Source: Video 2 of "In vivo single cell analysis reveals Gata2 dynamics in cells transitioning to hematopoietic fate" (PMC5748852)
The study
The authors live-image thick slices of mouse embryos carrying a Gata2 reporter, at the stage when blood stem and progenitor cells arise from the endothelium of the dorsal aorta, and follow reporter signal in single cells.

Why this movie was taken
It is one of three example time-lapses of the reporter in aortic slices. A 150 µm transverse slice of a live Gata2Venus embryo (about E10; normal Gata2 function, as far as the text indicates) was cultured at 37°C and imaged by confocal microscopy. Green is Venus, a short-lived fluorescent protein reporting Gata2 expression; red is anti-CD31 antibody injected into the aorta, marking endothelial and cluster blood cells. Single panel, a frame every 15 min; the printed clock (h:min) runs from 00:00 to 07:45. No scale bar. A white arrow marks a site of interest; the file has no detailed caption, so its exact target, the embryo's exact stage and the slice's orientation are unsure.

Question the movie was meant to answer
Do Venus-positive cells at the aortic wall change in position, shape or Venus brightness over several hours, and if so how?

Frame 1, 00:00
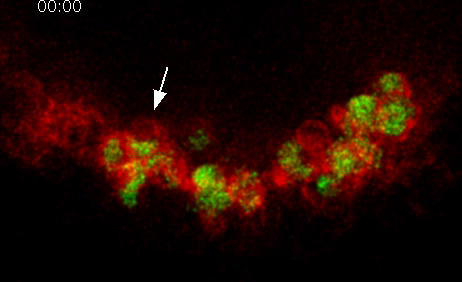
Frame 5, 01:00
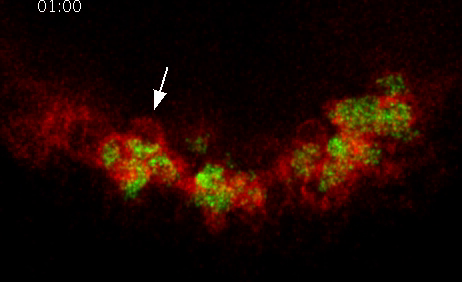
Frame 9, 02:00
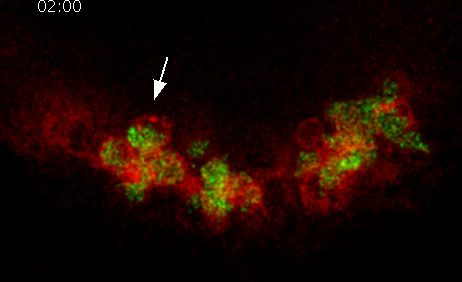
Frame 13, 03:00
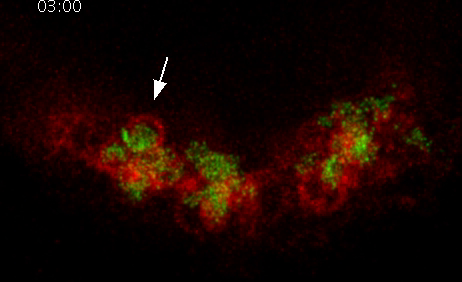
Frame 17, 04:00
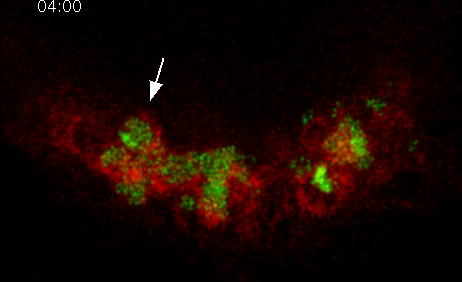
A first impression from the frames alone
A Venus-free CD31 dome forms first and Venus-positive cytoplasm then occupies it. Seen: a CD31-outlined dome with almost no Venus is visible from 00:30 and becomes a near-complete ring at 01:30, with a bright Venus cell at its base. By 01:45 Venus pushes into the outline, and by 02:00-02:15 it fills much of it under a CD31 cap. Established: blebs can start as cytoplasm-poor membrane domes that fill later, and the notes report a Venus-filled clear dome in another slice of this study. Inference: an emerging blood cell may enter the lumen by inflating membrane first and moving its contents in afterwards. The dome lasts about an hour before filling, which is long for a classical bleb, so a fluid-swollen compartment or a separate Venus-poor cell being displaced are real alternatives.

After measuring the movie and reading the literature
Glowing cell moves into an existing empty dome
On the wall of a mouse embryo aorta, one of two cell-sized, reporter-free membrane domes was taken over by a glowing blood-forming cell between 1 h 30 and 2 h while its twin stayed empty, and the movie cannot show whether dome and glowing cell were one cell or two.

The test that would settle this, whether the dome and the glowing cell share one membrane and one nucleus, cannot be run on this file. What follows concerns one event.

During blood cell emergence, wall cells of the aorta round up into the lumen. The first reader saw a CD31-outlined, Venus-free dome at the arrow that then filled with Venus. The time order is real. Venus in a fixed disc inside the dome is 0.5-5.1 from 00:00 to 01:30, then jumps to 30.7 and 59.0. The CD31 apex hardly moves (y = 112-115) while the Venus front climbs 13 px. Two corrections: the dome is at full height in the first frame, so nobody saw it form; and before 01:30 it is more a haze than a clean ring, with rim and core nearly equally bright in most fits.

I then ran the control the claim needs. A second dome of the same size, about 160 px to the right and also next to Venus cells, stays Venus-free in all 16 frames fitted. So 1 of 2 domes fills. Cell-sized Venus-free outlines therefore exist here without announcing a Venus cell, and the paper counts about 1,257 CD31+ckit+ Venus-negative cells per aorta. At 05:00 an empty ring of the same radius lies beside the arrowed cell. A separate Venus-negative neighbour that the Venus cell slid across is my first choice, about 50%.

A single cell with a leading, Venus-poor protrusion remains close, about 42%. In Video 1, transmitted light shows Venus spreading into a pre-existing dome (fraction 0.06 to 0.59, with a dip), and a detached cell later has a Venus-poor zone in one outline. Yet a second Venus body stays behind at the base with similar signal, so that event may also be two cells. The compaction of the arrowed cell at 05:00 first looked like volume passing into a bleb; but it is just as compact at 05:15, when the ring is gone, so the link is weak.

The source paper shows this event in Fig. 2B as emergence with changing Venus; the dome is nearly invisible there and is not discussed. Fig. S3A plots only intensity for the Video 1 cell. The nearest work opened, in zebrafish, describes internal pseudo-vacuoles in emerging cells, a related kind of clear compartment. Left as new is only the order of signals in one mouse event, with one ambiguous companion. Cause and mechanism are untested.

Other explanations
(1) One cell with a Venus-poor luminal protrusion (bleb-like, or cytoplasm ahead of a Venus-rich nucleus), later entered by its Venus-bearing body: about 42%. For: moving front under a fixed outline; Video 1 DIC, where the Venus-covered fraction of a pre-existing dome goes 0.06, 0.11, 0.22, 0.49, 0.41, 0.44, 0.55, 0.59 with an hourglass Venus shape, and at frames 13-15 a single round cell has eccentric Venus; at 05:00 the Venus body is small with unchanged sum. Against: 1 of 2 matched domes never fills; the body is equally small at 05:15 when the ring has gone, so compaction and ring do not track each other (1 of 2 compact frames); cell-sized and long-lasting for a bleb; a CD31 arc lies between pocket and Venus body in f7-8; in Video 1 the fraction is not monotonic, the window is fixed, a second Venus body of similar signal stays at the base (20.0k above, 28.2k below at f12), so the hourglass may be two overlapping cells, and the early dome there is partly granular. (2) Focus or plane change: about 6%; slice or projection is not stated for Video 2. Against: CD31 outline and neighbours stay while Venus rises. It could explain the one-frame ring. (3) Reporter switching on in the dome cell: about 2%; against: a moving front from a bright body. Division is not supported: two Venus daughters are not seen, unlike Fig. S4.

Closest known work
Nearest opened: PMC11136496 (eLife 2024, zebrafish; passages): emerging aortic cells with fluid-filled pseudo-vacuoles bounded by luminal membrane that regress after emergence; it cites avian vacuoles (Sato et al. 2023, not found in search) and mouse cystic formations by electron microscopy. Same: clear membrane-bounded compartments during emergence. Differs: internal vacuoles, not a luminal dome later occupied by the cell's reporter. PMC5748852 (source, opened): the same event, described as emergence with changing Venus. PMC8085226 (passages): zebrafish aorta mechanics, nothing comparable. PMC3989058 and PMC7817837: abstracts only, general bleb mechanics. Left as new: only the time order in one mouse event (plus one ambiguous one), a Venus-free CD31 dome first and Venus in the same place later.

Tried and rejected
My first draft favoured a single cell; the missing control (the twin dome) was then run and came out against it, so it was demoted. Discarded: wide-window circle fit, a refit that returned nothing, and the first twin-dome fit, which searched too low and landed on Venus cells (redone). Circle fits in f1, 2, 4, 11, 12, 14, 16, 17 landed small or off the dome and are not used for filling. The mid-cluster CD31-to-Venus gap (1-40 px) failed as a control, so absolute gaps are not used. An idea that shape concentrates Venus and feeds the plotted pulses is dropped as a claim: mean is 131-139 at 05:00-05:15 against 92 and 101, but from one plane, one cell, hand-set windows, and the authors' 3D check speaks against it. Whether Venus is nuclear is unknown: Fig. S4 hints at it, the text searched for 'nuclear' and 'nucleus' is silent. Pixel size is not printed, so lengths are in pixels.

